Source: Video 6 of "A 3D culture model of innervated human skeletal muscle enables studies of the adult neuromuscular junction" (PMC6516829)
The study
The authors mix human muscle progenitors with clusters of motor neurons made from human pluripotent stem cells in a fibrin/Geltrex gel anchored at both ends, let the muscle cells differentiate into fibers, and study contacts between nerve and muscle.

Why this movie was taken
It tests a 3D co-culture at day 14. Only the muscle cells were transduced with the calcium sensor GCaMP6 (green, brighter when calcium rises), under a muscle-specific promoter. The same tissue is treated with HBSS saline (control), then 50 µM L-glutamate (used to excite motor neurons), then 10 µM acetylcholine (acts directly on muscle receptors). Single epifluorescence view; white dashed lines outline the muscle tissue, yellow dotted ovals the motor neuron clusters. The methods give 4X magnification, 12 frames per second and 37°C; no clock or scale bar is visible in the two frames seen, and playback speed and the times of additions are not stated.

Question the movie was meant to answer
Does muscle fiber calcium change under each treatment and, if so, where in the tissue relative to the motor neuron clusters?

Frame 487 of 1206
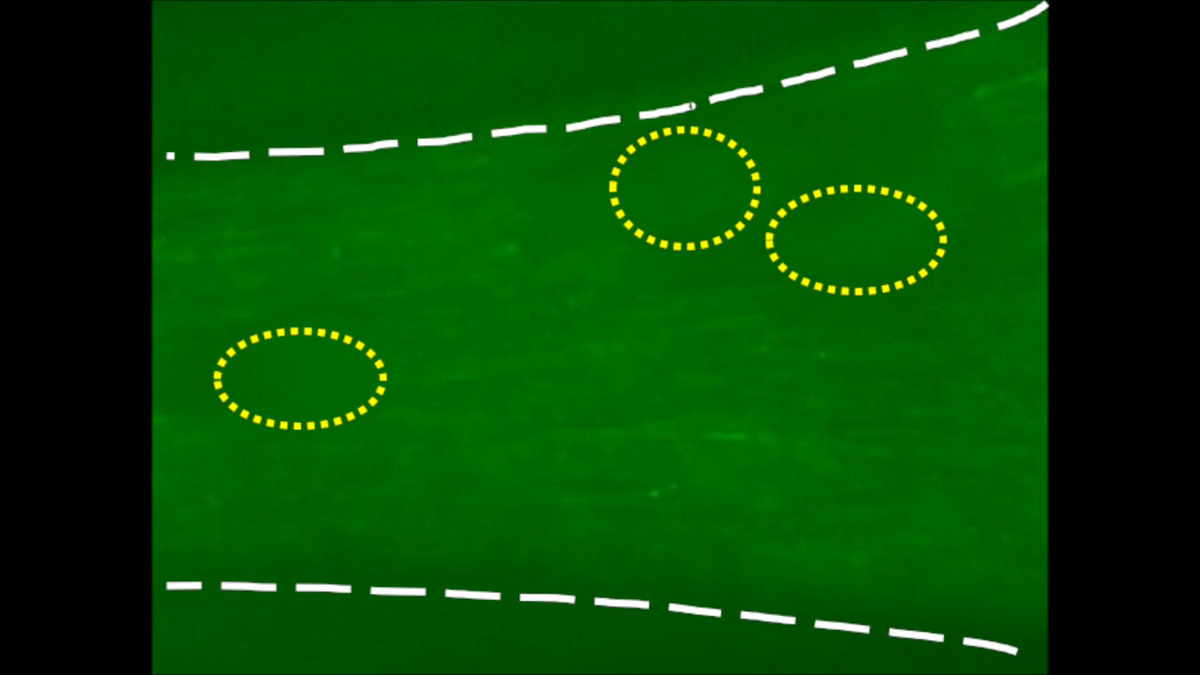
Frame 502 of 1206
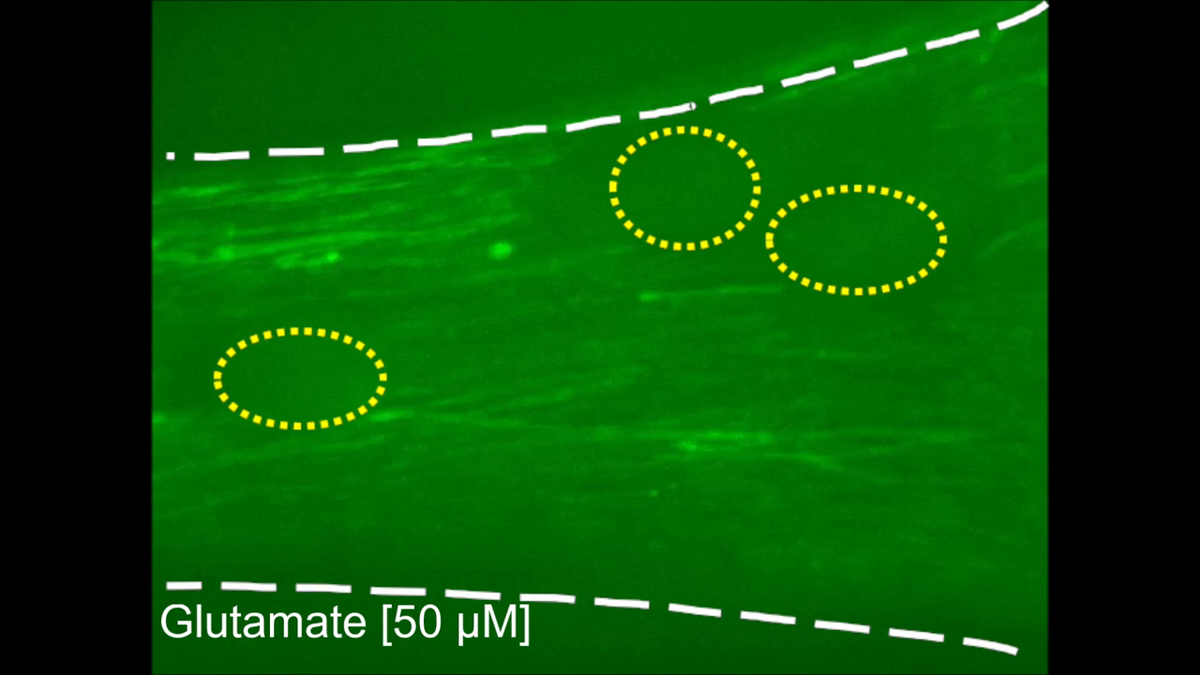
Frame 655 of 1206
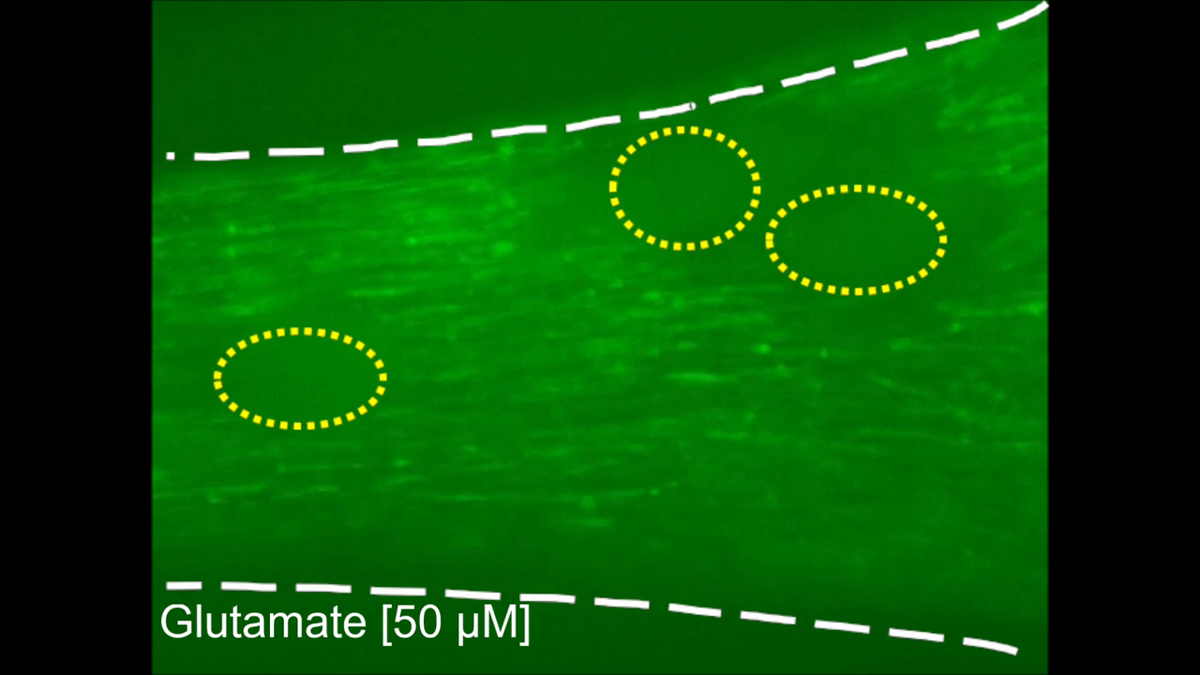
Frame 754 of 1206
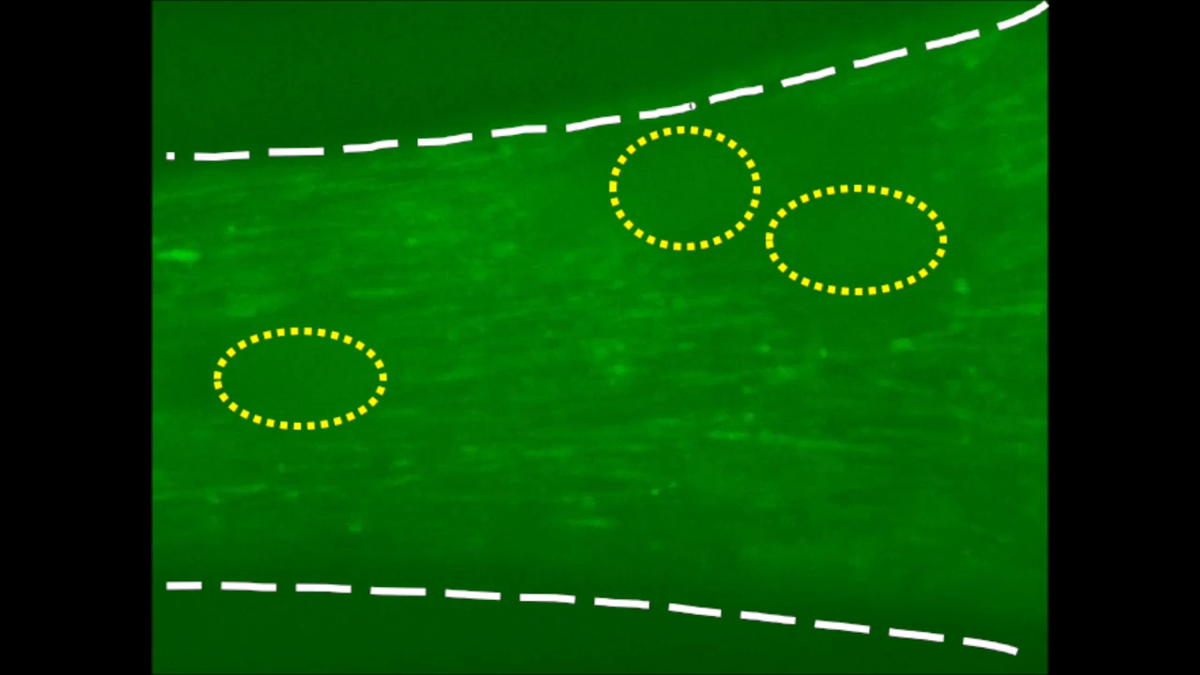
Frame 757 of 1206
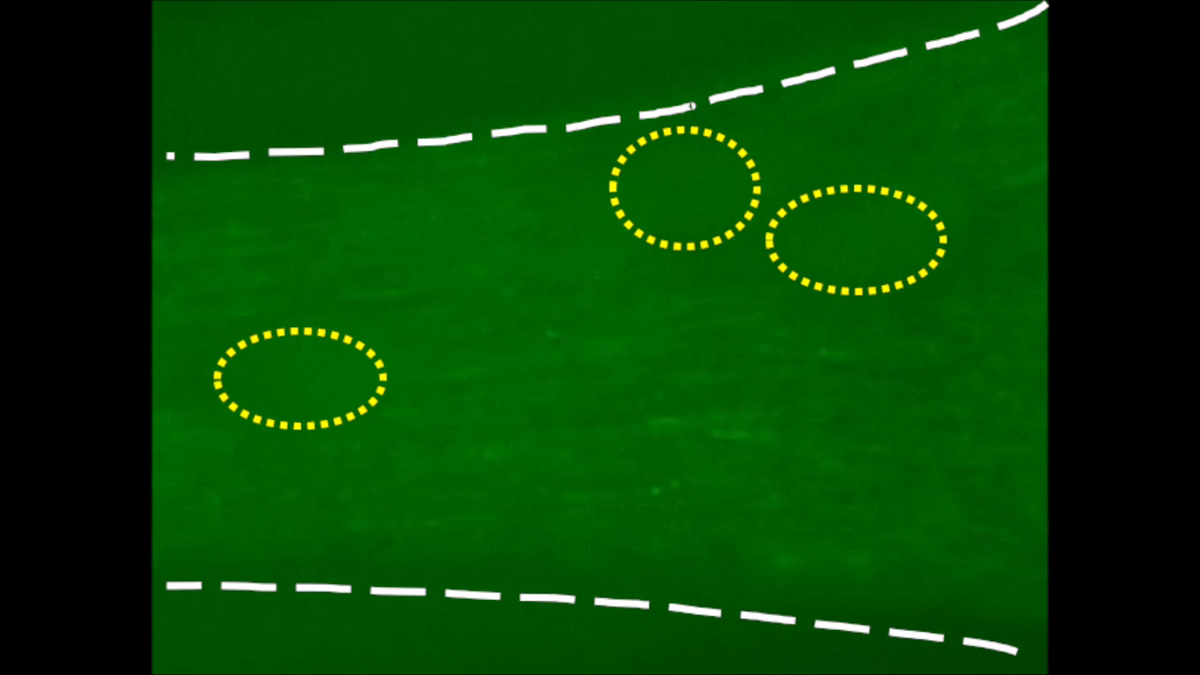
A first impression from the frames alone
A similar group of distant fibers fires together before and after glutamate, on opposite sides of the paired clusters. Seen: fibers in these two places rise together at frames 457-460 and again at 787-790, in what look like separate recordings. The two locations flank the paired clusters along the fiber axis. Inference: one motor neuron in the paired clusters could supply both sides, as a small motor unit. Alternatively, a long fiber may pass out of focus under the clusters, because the band slopes roughly toward the wider-end fiber. Either would be more informative than chance firing. Near-simultaneous flashes in muscle-only tissue keep a non-neural cause open.

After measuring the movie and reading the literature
Paired flashes repeat, but not the same fibers
Muscle fibers on both sides of the paired nerve clusters do flash together twice, before and after glutamate, but the right-hand fiber differs each time, the left-hand fibers differ over most of their length, and overall left-right matches are not shown to exceed chance.

No test of cause is possible here: this tissue has no receptor block, nerve imaging or depth stack. What can be tested is whether one group of fibers fires twice, and it does not hold up.

The first reader saw fibers left and right of the paired clusters light together before glutamate (457-460) and in a later clip (787-790), and suggested one small motor unit. The flashes are real in 2 of 2 events: fiber-shaped, rising within one kept frame and decaying slowly, with no splice and no measurable shift at onset.

The right-hand partner changes. None of the 2 active right fibers is active in both events; they lie 28 px apart, while the recordings are offset vertically by about half a pixel there. On the left, none of 6 exclusive stretches recurs at comparable size. One stretch, about x 240-350, is bright both times where two differently sloped bands meet; one shared fiber there cannot be excluded.

Nor is left-right matching shown to exceed chance: 5 matches against 3.4 expected (p=0.23) over all recordings, 2 against 0.85 (p=0.21) in the two unlabelled clips. With so few onsets this is absence of support, not disproof.

Several measurements cut the other way. Onsets in the first unlabelled clip are mildly clustered (p=0.016, uncorrected). The right fiber of the 457 event fired only then, with the only whole-length flash of the left band, which a hidden continuous fiber would also explain. At 787, 4 of 4 left stretches share their only quiet-period onset. So each event may be coordinated in itself; these selections were made after seeing the events.

Geometry probably created the impression of a repeat. A dark zone larger than the drawn ovals surrounds the paired clusters, so upper-tissue activity always appears on either side of it. That is inference.

In 5 other movies no recurring left-right group was noticed, though none was tested for it. Excess synchrony appeared in 1 of 5 baseline segments from the 3 movies tested, driven by one sample of Video 12.

The paper acknowledges spontaneous fibers, subtracts them, and says it never recorded spontaneous action potentials. Figures 2, 3 and 4 and both Figure 3 supplements show no fiber groups. The nearest paper opened, PMC4337710, already reports spontaneous transients in muscle-only human tissue; nerve-driven spontaneous activity is also published. The recurring-group claim should be dropped; one unexplained multi-fiber flash at 787 remains.

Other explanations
1. One motor neuron in the paired clusters supplying the same two-sided unit twice (about 5%). For: same-sample onset in 2 of 2 events; one left stretch shared. Against: right fiber changes (0 of 2 shared); the 787 right segment fires without the left group in 3 of 4 quiet onsets. Decisive test, nicotinic block or single-cluster stimulation, cannot be run here.
2. A long fiber hidden at the clusters, for the 457 event only (about 20%). For: similar depth from the upper edge on both sides; right fiber fires 1 of 1 with the whole-length left flash. Against: no continuous ridge in the dark zone late in the acetylcholine clip, a weak negative as the zone is blurred. Needs a confocal stack.
3. A local group of left fibers firing together at 787 through a shared axon, coupling, fusion or branching (about 50% for the left side alone; compatible with the best explanation). For: 4 of 4 stretches share their only quiet onset. Against: 1 event; all four also rise at HBSS wash-in, but so do many other fibers; spread light may join close ones.
4. Movement, splice or exposure artefact (about 2%). Against; horizontal motion at the right could not be measured.
The percentages for 2 and 3 concern single events and overlap with the best explanation.

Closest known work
Nearest: PMC4337710 (passages opened): spontaneous GCaMP6 transients, same MHCK7 promoter, in muscle-only human myobundles. Same: spontaneous flashes in human engineered muscle; differs: no neurons, no fiber groups. It keeps a non-neural cause open.
PMC6516829 (source; passages opened): spontaneous fibers acknowledged and subtracted; no group analysis seen.
PMC8175425 (passages opened): spontaneous twitch raised by motor neuron spheroids and blocked at the AChR in 3D human muscle; whole-tissue force only.
PMC7599749 (passages opened): human myotubes with rat cord explants, synchronous spontaneous contraction stopped by receptor blockers; not fiber-mapped.
PMC10730704 (passages opened): spontaneous muscle calcium abolished by curare in self-organizing human cultures; no recurring fiber group in the passages seen.
Left as new: nothing established; only an unexplained single multi-fiber flash at 787 and one left-right coincidence at 457.

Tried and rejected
Same group twice: right rejected (0 of 2 fibers), left mostly rejected but one stretch unresolved. Left-right excess: not found in any selection or tolerance tried (p 0.20-0.57). Other pairs also not in excess: left-middle p=0.98, right-middle p=0.79. Synchrony by segment of this movie: p (variance) 0.12, 0.60, 0.016, 0.74; this test merges touching fibers and would miss close groups. Motion: first check contaminated by an overlay; rerun overlay-free with a 2 px control. Registration: a check included overlays and is discarded; the overlay-free result in a check shows a shift of 0.4-2 px between the clips, far below the 28 px separation at the right; horizontal shift at the right failed its control. Fiber through the dark zone: none seen, weak negative. First detectors failed or were over-sensitive.

